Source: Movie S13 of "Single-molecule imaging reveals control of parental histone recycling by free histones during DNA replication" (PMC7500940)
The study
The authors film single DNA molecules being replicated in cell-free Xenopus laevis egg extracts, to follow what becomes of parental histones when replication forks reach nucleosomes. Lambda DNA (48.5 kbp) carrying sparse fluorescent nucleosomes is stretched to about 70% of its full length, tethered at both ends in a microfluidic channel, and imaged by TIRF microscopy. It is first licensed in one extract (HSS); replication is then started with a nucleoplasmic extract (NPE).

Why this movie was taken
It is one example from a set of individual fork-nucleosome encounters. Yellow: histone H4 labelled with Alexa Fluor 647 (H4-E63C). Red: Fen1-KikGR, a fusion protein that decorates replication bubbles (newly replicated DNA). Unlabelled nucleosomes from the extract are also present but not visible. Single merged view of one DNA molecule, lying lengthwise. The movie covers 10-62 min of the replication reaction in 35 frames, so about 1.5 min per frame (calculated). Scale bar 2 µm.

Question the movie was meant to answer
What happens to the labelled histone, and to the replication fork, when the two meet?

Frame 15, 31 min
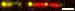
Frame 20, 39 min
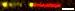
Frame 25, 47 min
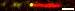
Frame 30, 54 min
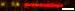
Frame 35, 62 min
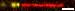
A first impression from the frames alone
Two distant forks are arrested together and restart in the same interval. Frames: after the bubbles merge (36 min), the tract stays about 4.7 µm long until 47 min. Between 47 and 48 min both ends move outward: the far end by about 0.4-0.5 µm in one step, the inward end slightly at first and then by more than 1 µm by about 51-53 min. The H4 foci ahead do not move toward the tract, so the whole molecule did not drift. Established: forks move independently in most settings, but they share DNA tension and torsion on a doubly tethered molecule. Inference: one shared constraint, such as tension, torsion, a surface snag or a compacted block, may have held both ends. The histone beside one fork would then be only part of the block, or a bystander. One nucleosome holds about 147 bp, roughly 35 nm at this stretch, so its unwrapping cannot supply a step of several tenths of a micrometre.

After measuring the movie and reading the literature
Far tract end shifts when block clears
In one DNA molecule, when a bright histone spot blocking one replication fork vanished, the opposite end of the copied DNA shifted outward about 0.4 µm in the same frame interval; the two ends had not stopped together, and whether the far shift is new copying or stretched DNA settling cannot be decided without a DNA or tether label.

What is missing comes first: neither DNA, tether points nor the fork helicase is labelled in this movie, so the cause of the far-end shift cannot be tested. This is one event in one molecule, and none of three other scorable movies shows the same plateau and joint release.

On this molecule a fork moving left meets a labelled histone spot and waits. When the spot goes, both ends of the copied tract move outward. That is real: tract length is 4.55-4.67 µm from 36 to 47 min, 5.2 µm one frame later and 7.0 µm at the end. The far end settles about 0.44 µm further out, six times its earlier scatter, with any of the signals tried. The histone spot disappears in the same interval, and the published kymogram shows the jump. As a single-frame move it is only slightly larger than earlier ones; it stands out because it lasts.

Joint arrest is not supported. The far end is at its resting place when first visible, at 17.6 min; the left end stops at about 25-27 min. The bubbles also join during the left stall, although their inner edges had nearly stopped for a few frames too. In S8 and S16 one end slows or stays while the other advances.

A restart of the far fork is possible but not shown. After the step the far end falls back 0.4 µm, returns, and then gains at a rate not clearly above zero, about a tenth of normal fork speed. Against my reading, a fall of similar size appears once in S16 at one threshold, the two ends do not move together after release, and the step fits normal fork speed if spread over two intervals. Fen1 signal on the right rose 4% raw or 17% normalised, so it does not decide. The leftmost histone spot moved outward by 0.14 µm at the event, but moved slightly more five minutes earlier, with no tract step.

I put DNA settling after loss of the block at 45%, true restart at 25%, and slip at an already copied end at 20%. The authors say nucleosomes take up slack here and that very bright spots may be higher-order structures; known decompaction steps in egg extract are about 200 bp, so several would be needed.

The paper draws the event and discusses only the left fork. The nearest opened work is the source itself. What remains is a caution that a tract end on stretched DNA is not always a fork position.

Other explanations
1. Far fork really restarted and copied about 1.8 kb (25%). For: lasting gain; normal speed over two intervals; normalised Fen1 +17%. Against: fall-back at frame 28, almost no later growth (unless it reached the DNA end), raw Fen1 only about +4%. It could be coincidence; a shared cause is not shown.
2. Far end is already the DNA end or its tether, and slipped or re-anchored (20%). For: still from its first visible frame; no H4 beyond about px 62; about 10.4 µm lies left of the edge against about 11.5 µm expected for lambda at 70% stretch (calculated). Against: needs to coincide with focus loss; tethers unmarked.
3. Positional wander of the tract by chance (5%). For: co-outward intervals of 1 px or more are common. Against: the shift persists for 10 frames.
4. Common torsion or tension arrest of both forks (3%). Against: ends stopped about 8 min apart; bubbles joined during the left stall; ends uncoupled in S8 and S16. Several biotins per end may restrict rotation, so torsion is not excluded by geometry; topoisomerases in extract would relieve it (established knowledge, not tested).
5. Drift or display fault (2%). Against: ends move oppositely; drift-aligned; same in the figure.

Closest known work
PMC7500940 (source, opened) is nearest: same molecule, stall then eviction reported; the far end is drawn, not discussed. What is left as new: only the note that the far end moved in the same interval, in 1 molecule.
PMC7615807 (opened in passages): same Fen1-mKikGR assay with cohesin as roadblock; stalling, pushing and removal; no coupled two-end restart in the passages read.
PMC10041109 (opened in passages): interphase egg extract compacts DNA about 60%; force-induced decompaction in metaphase extract has median steps of about 200 bp (66 nm). Same kind of mechanical release; no replication, and several such steps would be needed here.
PMC8056035 (review, opened in passages): describes these assays and cites 'Uncoupling of sister replisomes' (PMC3004751), which is not in the open collection; a lead only.
PMC12658067 (abstract only): T7 replisome stalling under torsion; a single replisome assay.

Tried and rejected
Scale-bar or codec leakage at px 62-64: rejected as the cause, though edges beyond px 63 may be cut short in the movie. Interior texture registration: implausible jumps, unusable. Fen1 content right of px 49: raw and normalised results disagree. Retreat test against other movies: brightness-filtered, 1 of 15 intervals with a fall of 2 px or more in S13; S8 0 of 23; S16 1 of 18 at the lower threshold, 0 at the higher; S15 one (7.7 px) that is a brightness dropout: not a clean discriminator. Post-release common movement: r=-0.18, against my translation idea. Pre-event jitter of the edges is shared (r=0.74, a check, 8 frames). Outward-step correlations: -0.29 in S13 and 0.11, 0.00, 0.27 in the others, with dropout contamination. My earlier argument that a linear DNA end is free to rotate was withdrawn: each end carries several biotins.

